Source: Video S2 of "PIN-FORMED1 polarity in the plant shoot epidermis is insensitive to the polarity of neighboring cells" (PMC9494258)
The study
In the Arabidopsis shoot epidermis, the auxin exporter PIN1 sits unevenly on the cell membrane, giving each cell a polarity. The authors switch on the kinase PINOID (PID) in scattered epidermal cells of pid-4 mutants, which lack normal PID function and form flowerless, dome-like shoot tips, to ask what sets PIN1 polarity.

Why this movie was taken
It follows one living pid-4 meristem by confocal microscopy before and after dexamethasone induction of Cre-lox clones. Magenta (brightest parts near white) is PIN1-GFP; green is PID-2V, PID fused to two VENUS copies, marking cells in which the clone was induced. The caption describes an animated series of four time points; the matching figure lists 0 h (before induction), 4, 8 and 24 h. The file has 5 frames, so how they map to time points is unsure; use the printed clock. Single panel, scale bar 10 µm. The authors judge polarity from arcs of GFP extending past cell junctions and around cell corners.

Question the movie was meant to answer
How is PIN1-GFP distributed over time in cells with and without PID-2V, relative to the meristem centre and to neighbouring cells?

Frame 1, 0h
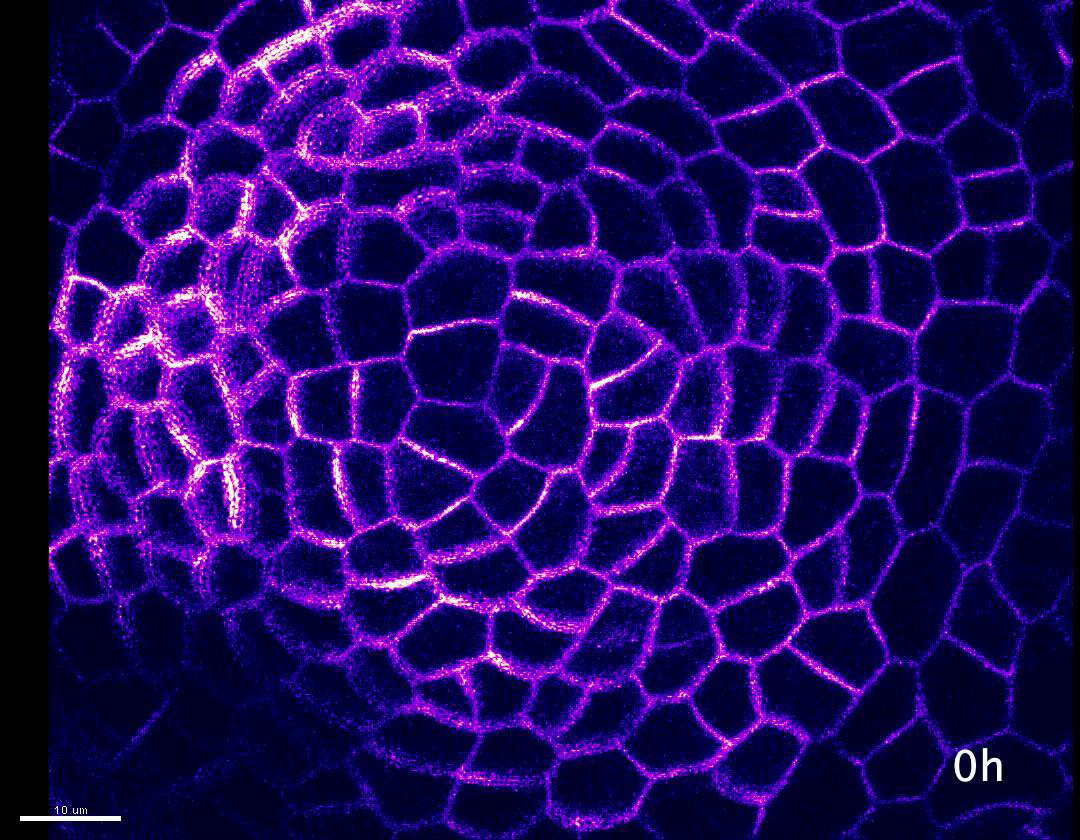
The outer cell layer of a *pid-4* shoot meristem is exporting auxin through PIN1, and where PIN1 accumulates on each cell's membrane biases the direction of that flow. In wild-type meristems, epidermal PIN1 converges on local sites where auxin accumulates and flowers start. The kinase PID phosphorylates PINs and is described as switching PIN1 from the basal to the apical, shootward side of cells (PMC10691239); these *pid* shoot tips form no flowers. Restoring PID in scattered cells will test whether each cell reorients only its own PIN1 or also affects its neighbours.

This is the mutant baseline, because 0 h is before induction; only PIN1-GFP is evidently displayed, so the view itself cannot show whether any cell contains PID-2V. PIN1-GFP outlines cells across the dome, more strongly in the small cells of one flank than in the large, dim peripheral cells, which may reflect expression or imaging depth. PIN1 is uneven within cells: several flank cells carry broad, curved bands on the side away from the centre, suggesting outward polarity. This remains tentative, because sloping walls also look broad and a shared wall merges signal from two cells. Some thin, bright, straight partitions are probably recent division walls, where both daughters contribute PIN1. No flower primordium is evident, consistent with a tissue that has polarity but fails to focus auxin.

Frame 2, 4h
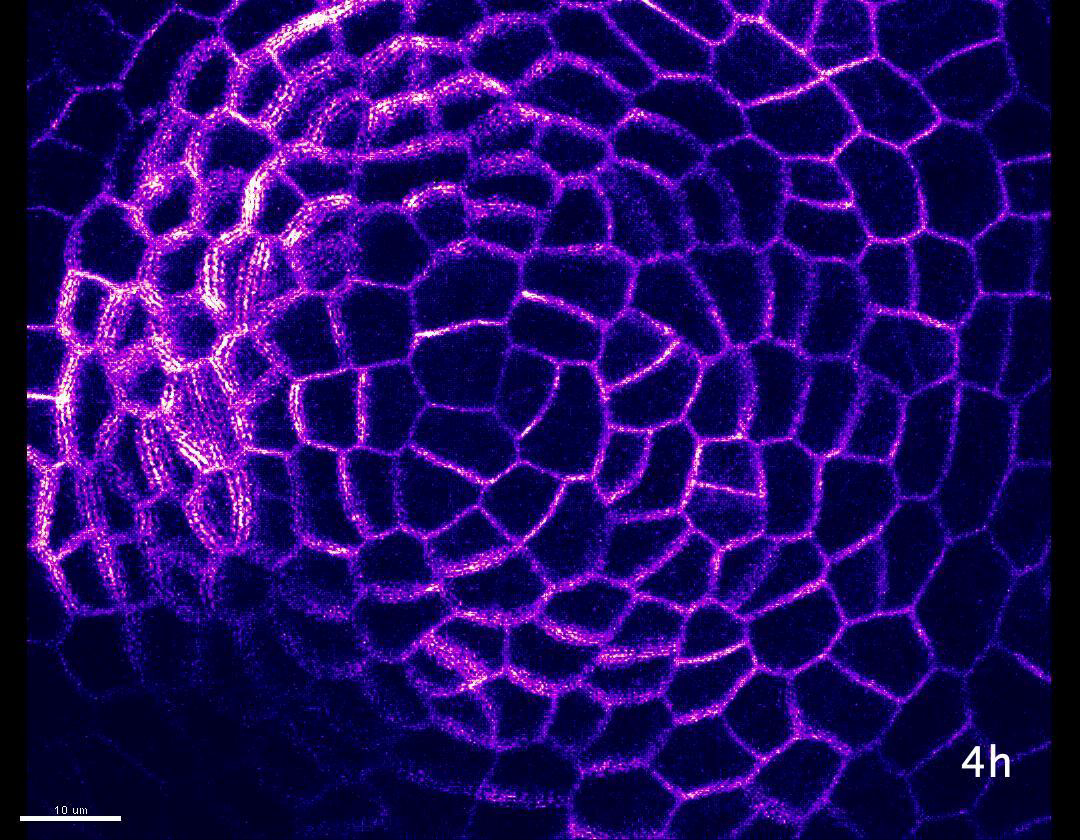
The meristem epidermis largely keeps its *pid-4* PIN1 pattern 4 h after induction. Some delay is expected, since Cre must enter nuclei and recombine DNA before PID-2V is made. Only PIN1-GFP is evidently displayed here, so the frame cannot say whether any cell already contains PID-2V; it shows only that any kinase present has not visibly reorganised PIN1.

The clearest change is cell division. Between the centre and the periphery, at least three cells have gained PIN1-lined partitions. Two neighbours had faint internal streaks at 0 h, probably forming cell plates, and are now crossed by strong walls. A third, closer to the centre, has also been cut in two. PIN1 is known to be delivered to cell plates, so this supports reading thin, straight partitions as recent divisions, and such walls say little about polarity.

Many broad outer bands persist, consistent with the tentative outward polarity. In cells followed from 0 h, the balance of PIN1 between the inner and outer walls has barely moved: a cell just below the centre and one on the bright flank still carry less on the wall facing the centre than on the opposite one. The brighter flank may reflect a slight change in viewing angle.

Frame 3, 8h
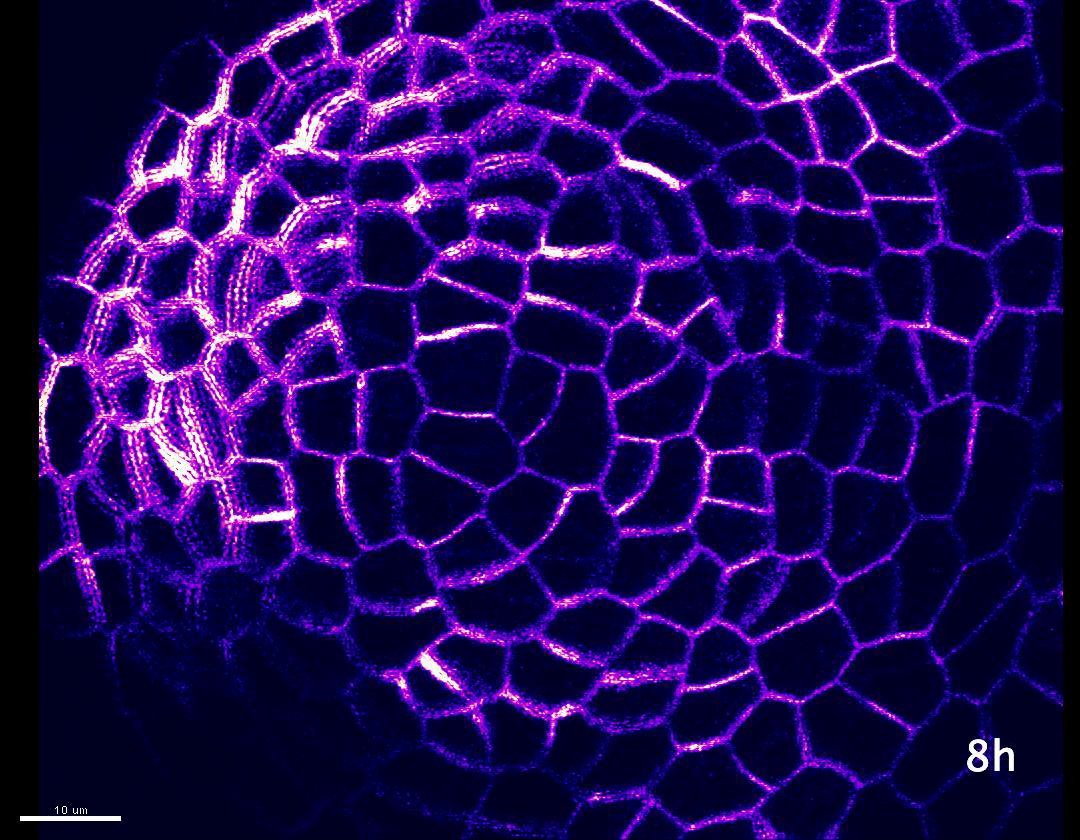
A few cells on the upper side of the dome have begun to shift PIN1 toward the meristem centre by 8 h, while most of the *pid-4* epidermis keeps its earlier pattern. In the clearest case, the wall facing the centre becomes one of the brightest in the tissue while the same cell's outer band fades. Its inner-to-outer PIN1 ratio rises from about 1 at 4 h to 3 or more. No new wall explains this, and a matched outer-banded cell below the centre stays near 1. A neighbour nearer the centre also brightens along its inward wall. Shared signal still hides which side of a wall carries the PIN1, and with only PIN1-GFP evidently displayed these cells cannot be tied to PID-2V. The slightly changed view, which dims peripheral walls, could exaggerate the loss of the outer band but less easily the gain on the inner wall.

More cells complete cytokinesis. New PIN1-lined partitions cross a cell near the centre, one beside the brighter flank that showed a faint streak at 4 h, and several toward the periphery. Another new partition meets an older wall to form a bright V pointing toward the centre, so one arm of that V is a division wall. In a cell already partitioned by 4 h, hazy PIN1 beside the new wall has faded while the wall persists, perhaps as leftover internal PIN1 is delivered to the membrane or degraded.

Broad outer bands largely persist elsewhere, with no coordinated reversal.

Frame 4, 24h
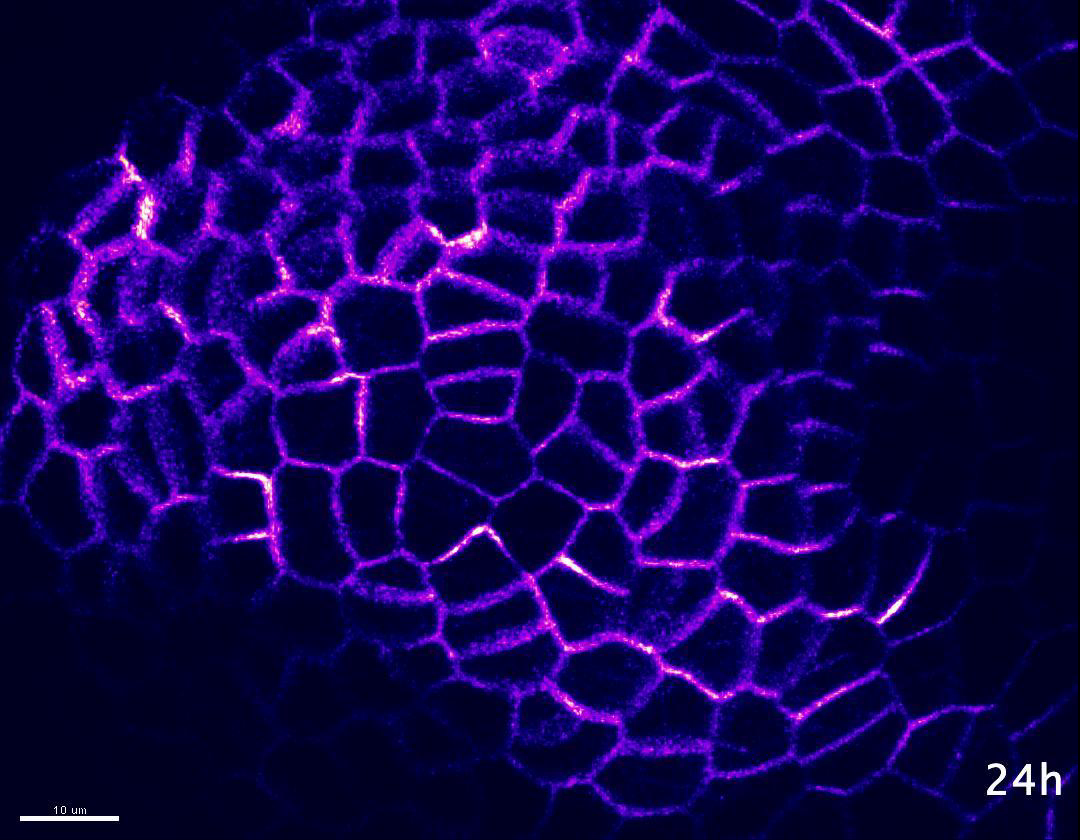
Between 8 and 24 h, PIN1 shifts toward the meristem centre in many more cells, though patchily rather than as a uniform reversal. A cell just below the centre now has a peaked arc on its inward edge: its inner wall carried roughly half as much PIN1 as its outer wall at 8 h and now carries more. In a cell inside the bright flank, the wall facing the centre has gone from about equal to nearly twice the opposite wall, mainly because the outer wall lost PIN1. A cell higher on the dome carries a cup-shaped arc on its inward side. These arcs suggest inward polarity in individual cells, as expected if restored PID redirects PIN1 toward the apex.

One lower-flank cell has a bright arc that wraps around a corner onto its inner side. Its upper and inner walls were already strong at 8 h and its lower arm is the partition made by then, so this cell is weaker evidence for a new reversal.

Many broad outer bands on the bright flank have weakened or broken up. Dimmer signal and a changed view could explain some of that loss, but less easily the new arcs, which change relative to other walls of the same cell. Divisions continue, with a new partition crossing a cell beside the centre.

Only PIN1-GFP is evidently displayed, so whether the repolarised cells are clones or neighbours remains open.

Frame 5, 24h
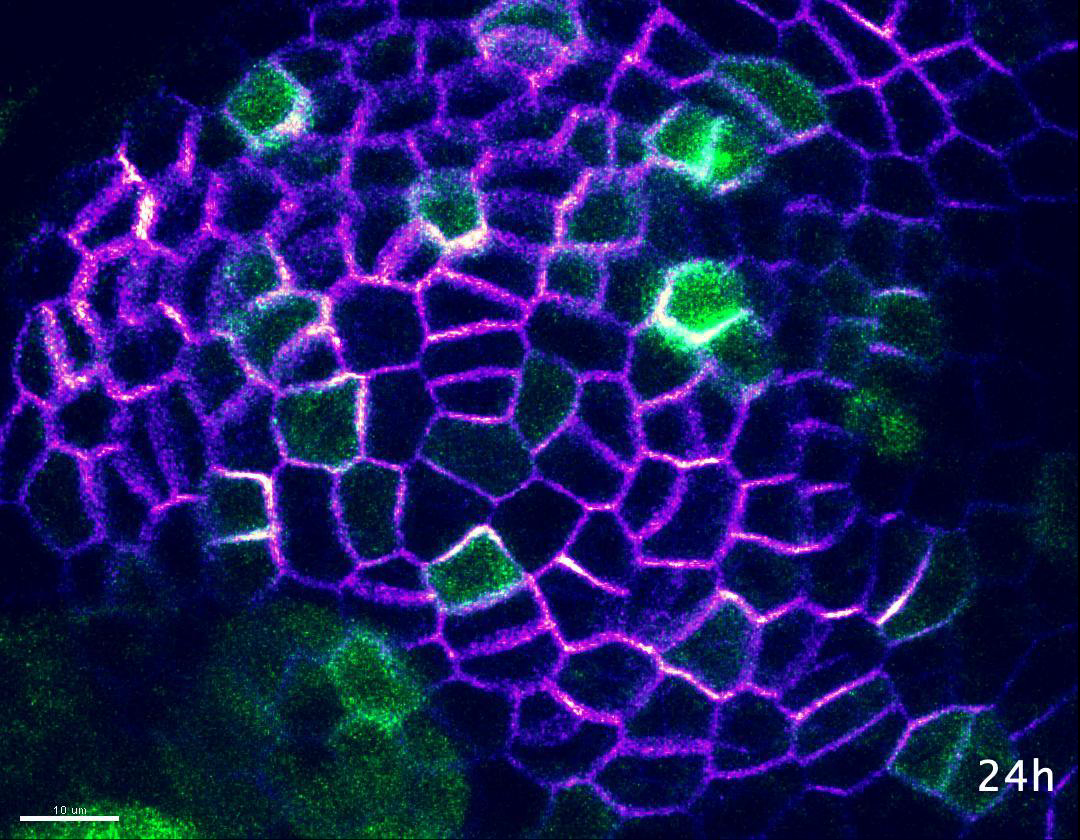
The added channel shows that the cells with the clearest inward PIN1 arcs are PID-2V cells. No time has passed, since the PIN1 pattern is the same 24 h one. The cell just below the centre, the flank cell whose PIN1 moved to its inner wall, the cup-shaped arc higher on the dome and the lower-flank cell with the corner-wrapping arc all contain PID-2V, the last only faintly. The upper-dome cell whose inner wall brightened by 8 h appears to have become a strongly labelled pair of daughters. Several clones on different sides of the dome concentrate PIN1 toward the centre, so the shared cue is probably the meristem centre. VENUS bleed-through is unlikely to create these arcs, because even the brightest clone's interior is no brighter than unlabelled cells in the PIN1-only view. In that brightest clone, one arm of the inward V is the partition that had formed by 8 h; it now separates the cell from a fainter PID-2V cell, probably its sister, so the other walls are the better evidence of polarity.

Many PID-2V-negative cells, including one directly outside the clone just below the centre, keep broad outer bands. This suggests a largely cell-autonomous response, probably through PIN phosphorylation. A few strong walls border no obvious clone, so neighbour effects remain possible. Weakly labelled cells near the centre show no clear polarity.

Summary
In the shoot epidermis, each cell's PIN1 placement biases where it exports auxin, and PID, by phosphorylating PINs, is known to promote shootward placement. At 0 h, many *pid-4* flank cells carried broad PIN1 bands on the side away from the meristem centre, suggesting outward polarity, and no flower primordium was evident. At 4 h this pattern largely held while cells divided and lined new partitions with PIN1.

At 8 h outer bands still dominated, but an upper-dome cell had moved PIN1 toward its centre-facing wall: its inner-to-outer ratio rose from about 1 at 4 h to 3 or more, without a new wall. The later clone map places this cell as the probable mother of a strongly labelled PID-2V pair, so reorientation had probably begun by 8 h.

By 24 h, inward arcs marked several more cells, and the added channel identified the clearest as PID-2V cells. Many unlabelled cells kept outer bands. Restored PID therefore probably reoriented PIN1 cell by cell, with the centre as a shared reference. No new flower appeared within 24 h.

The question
Partly answered. Before induction (0 h), PIN1 is biased away from the centre in many flank cells. At 24 h, PID-2V cells on different sides of the dome concentrate PIN1 toward the centre, while many PID-2V-negative cells, some beside clones, keep outward bands. Following single cells shows this best. The inner-to-outer ratio goes from about 0.7 to 1.2 in the clone just below the centre and from about 0.8 to 1.8 in a flank clone. This supports a largely cell-autonomous reversal that does not simply point toward or away from neighbours. Timing is less certain because PID-2V is displayed only at 24 h, so its presence or absence earlier cannot be read. Shared walls, fresh division walls, sloping flanks and weak central cells leave some polarities unresolved, so small neighbour effects cannot be excluded.

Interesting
1. Reorientation may be asynchronous. The upper-dome clone's inner wall strengthens between 4 and 8 h, whereas the clone just below the centre and the flank clone cross over clearly only between 8 and 24 h. The brightest clone's V is weaker evidence, because one arm is a division wall formed by 8 h. Recombination or PID accumulation may vary between cells. Moderate confidence; test with hourly two-channel imaging and cell tracking.

2. PID level alone may not set the response. The lower-flank cell has a strong inward arc, although partly made of a division wall, at a PID-2V level similar to faint central cells that show no clear polarity and well below that of the clone just below the centre. A low threshold, with central cells too close to the centre for a directional cue, would fit. Low confidence; test with graded induction, relating PID-2V level and distance from the centre to polarity.

3. Some strong 24 h walls border no obvious clone. One just below the centre may be a recent division wall loaded with PIN1; others could reflect neighbour responses or undetected PID-2V. Low confidence; test with lineage tracking, mosaic PIN1 labelling to assign each side of a wall, and an auxin reporter.

